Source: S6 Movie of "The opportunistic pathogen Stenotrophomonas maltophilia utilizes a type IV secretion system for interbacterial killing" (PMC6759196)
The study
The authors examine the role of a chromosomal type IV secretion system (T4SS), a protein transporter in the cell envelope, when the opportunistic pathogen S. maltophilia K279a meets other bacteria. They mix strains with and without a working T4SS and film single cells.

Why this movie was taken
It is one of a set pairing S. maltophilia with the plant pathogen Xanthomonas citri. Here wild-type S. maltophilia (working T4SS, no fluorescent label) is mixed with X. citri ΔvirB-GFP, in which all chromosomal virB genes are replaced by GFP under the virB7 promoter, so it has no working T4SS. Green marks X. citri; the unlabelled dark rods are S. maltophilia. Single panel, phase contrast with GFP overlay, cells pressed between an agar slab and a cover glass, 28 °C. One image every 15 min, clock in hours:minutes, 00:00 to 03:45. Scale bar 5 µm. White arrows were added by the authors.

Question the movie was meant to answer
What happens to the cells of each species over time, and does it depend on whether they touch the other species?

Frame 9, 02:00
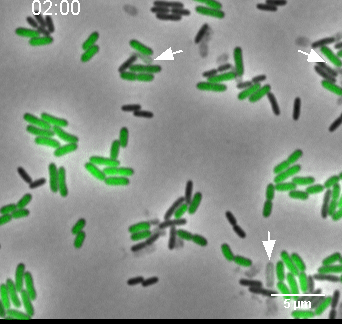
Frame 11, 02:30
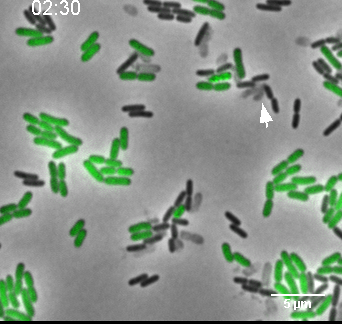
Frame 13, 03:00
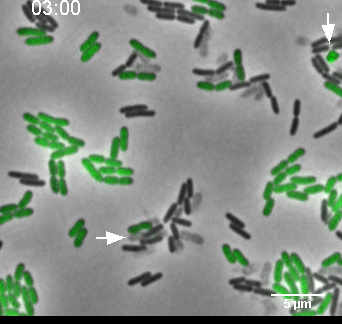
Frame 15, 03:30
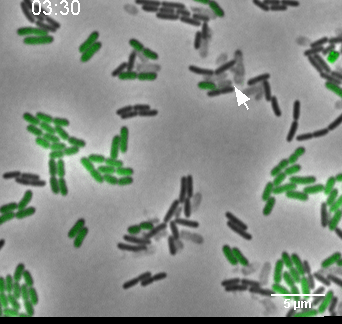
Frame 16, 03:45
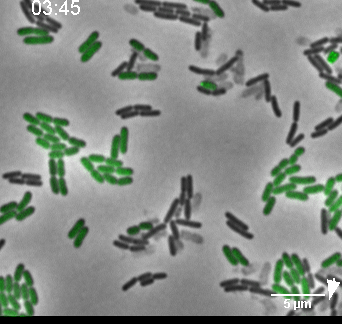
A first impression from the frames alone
X. citri away from S. maltophilia nearly stop elongating in the second half, while nearby isolated S. maltophilia keep growing. The notes say untouched X. citri keep multiplying, but growth looks strongly unequal after about 02:00. By eye in the close-up, the X. citri beside the kin group lengthens by roughly 60% from 00:00 to 01:45. Its two daughters gain only about 20% from 02:00 to 03:45. The S. maltophilia pair just above gains about 70% in the same second interval. Other isolated X. citri pairs formed near 02:00 are still pairs of similar size at 03:45, and the two parallel X. citri pairs change little after 02:45. Isolated S. maltophilia pairs lengthen and constrict again. A non-contact, species-specific slowdown could reflect a diffusible S. maltophilia product, competition for nutrient or oxygen, lysate sensing, or light damage that GFP-bearing cells feel more. It matters because part of the competitive outcome might not need contact, and slow growth could change how sensitive cells are to killing.

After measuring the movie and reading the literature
Isolated Xanthomonas abruptly slow, and Stenotrophomonas slow too
About two hours into this film all five measured Xanthomonas microcolonies almost stop growing within minutes of each other while four Stenotrophomonas ones slow by about half, and because the same step is stronger in two films with the Stenotrophomonas virD4 mutant it more likely reflects the closed slide or the imaging light, neither of which was tested, than a Stenotrophomonas weapon.

The tests that would settle the cause are missing: no film of X. citri alone, no light-dose series, no oxygen or nutrient measurement, and one film per condition. They cannot be run from these movies.

What is seen is clear. Measured on the phase image, so that fading GFP cannot shrink the cells, 5 of 5 isolated X. citri territories drop from 0.33 to 0.08 per hour at 2.11 h, with a spread of 0.04 h; three thresholds agree. The reader's named pair gains 81% from 00:00 to 01:45 and 16% from 02:00 to 03:45. The contrast is only partial, however: 4 of 4 isolated S. maltophilia territories also slow, from 0.57 to 0.31 per hour, at 1.90 h. It is a shared slowdown of unequal depth.

Other films argue against a S. maltophilia weapon. With the virD4 mutant, X. citri halts at 1.49 h in S7 (8 of 8 fitted territories, one bordering S. maltophilia) and at 2.49 h in S8 (5 of 5), both to 0.03 per hour. S7 has no working T4SS on either side, and the paper reports no lysis for that pairing. S. maltophilia slows in S8 (4 of 4, to 0.17) and S7 (1 of 1, to 0.08), though in S7 about 0.6 h after X. citri.

S9, with wild-type S. maltophilia, is mixed. One isolated X. citri pair grows at 0.29-0.48 per hour to 04:30, and 3 of 5 boxes followed past two hours do not slow markedly; two do, and the field total slows as well. S9 therefore weakens, but does not exclude, both light and a S. maltophilia product.

The cause is inferred. A static chamber closed by adhesive running out of oxygen or a preferred nutrient fits best (about 48%); oxygen decline is a recognised limitation of sealed pads. Accumulated blue light is a close rival (about 33%): it arrests three bacterial species after roughly 5-16 exposures, and these halts follow about 6-10 images. An X. citri-only slide with fields imaged at different light doses would separate them: light predicts a field-by-field time, depletion a slide-wide one.

In the passages read the paper mentions only the shorter doubling time of S. maltophilia; Fig 2 plots lysis. The practical lesson is limited: in S6, S7 and S8, growth comparisons between the species should use the time before the break.

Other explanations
(1) Cumulative blue excitation light, about 33%. FOR: a dose threshold gives a field-wide abrupt arrest; PMC7193368 arrests B. subtilis, E. coli and C. crescentus with about 5-16 one-second CFP exposures; here the breaks follow about 6-10 images; it need not require GFP, so slowing of unlabelled S. maltophilia does not refute it. AGAINST: one S9 X. citri-GFP pair grows at 0.29-0.48 per h through 19 images; one S13 box still grows at 3 h. Exposure is not given, so open. (2) Diffusible S. maltophilia product or competition by S. maltophilia, about 8%. AGAINST: S. maltophilia slows too (9 of 9 territories in three films); in S9 beside wild type 3 of 5 X. citri boxes do not slow markedly. FOR: no X. citri-alone film; S9 groups B and D do slow; X. citri falls further than S. maltophilia in 3 of 3 films. S. maltophilia VirD4 is not required (2 of 2 ΔvirD4 films), and S7 has no working T4SS in either species. (3) Temperature drift, about 6%: synchronous and species-dependent, but warming should not slow S. maltophilia; untested. (4) Lysate of dying kin, about 3%: S7 has the earliest arrest and the paper reports 100% non-lysed for that pairing (Fig 2B). (5) Segmentation, focus or fading artefact, about 2%: three thresholds agree and the same measure finds continued growth in S9.

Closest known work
Nearest, opened (passages): PMC7193368, growth arrest of bacteria on pads under blue excitation; same kind of arrest, other species, 445 nm, 1-min spacing, cause tested there. Opened (passages): PMC3073907, states that oxygen declines and aerobes may be affected in sealed agar-pad imaging; no measurement of two species. Opened (passages): PMC7286519, X. citri and E. coli on casamino-acid-depleted pads grow with significantly reduced speed; no synchronous step in passages read. Abstract only, not opened: PMC12904278 (Pseudomonas lactucae siderophores inhibit X. campestris without contact) and PMC5062028 (Pseudomonas starves X. fragariae of iron); both are non-contact inhibition, by other producers. Left as new: only the measured timing and the unequal depth of slowing in these two species.

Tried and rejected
Measurements against my reading: (a) S9 is not a clean negative. Field-wide X. citri growth there falls from 0.28 to 0.12, 0.06, 0.13, 0.06 per h (confused by lysis, crowding and halo); group B slows 0.36 -> about 0.20 and group D 0.34 -> 0.09 near crowding or merging; pair C (ghosts in the box) is slow throughout, 0.17-0.27; pair A and the left group do not slow. One S9 S. maltophilia box falls 0.43 -> 0.17. (b) In S7 the two species break 0.6 h apart (n=1 S. maltophilia). (c) The most distant S6 territory has the highest late rate. (d) S9 density is highest without a common halt. Unusable: GFP loss as a light meter (display scaling uncalibrated, changes in S9); S17 fixed boxes lost the cells; S13 has noisy 20-min steps of 0.0-0.4 per h in two small boxes and a different strain. Green masks were avoided because GFP fades (146 -> 51 in S6).

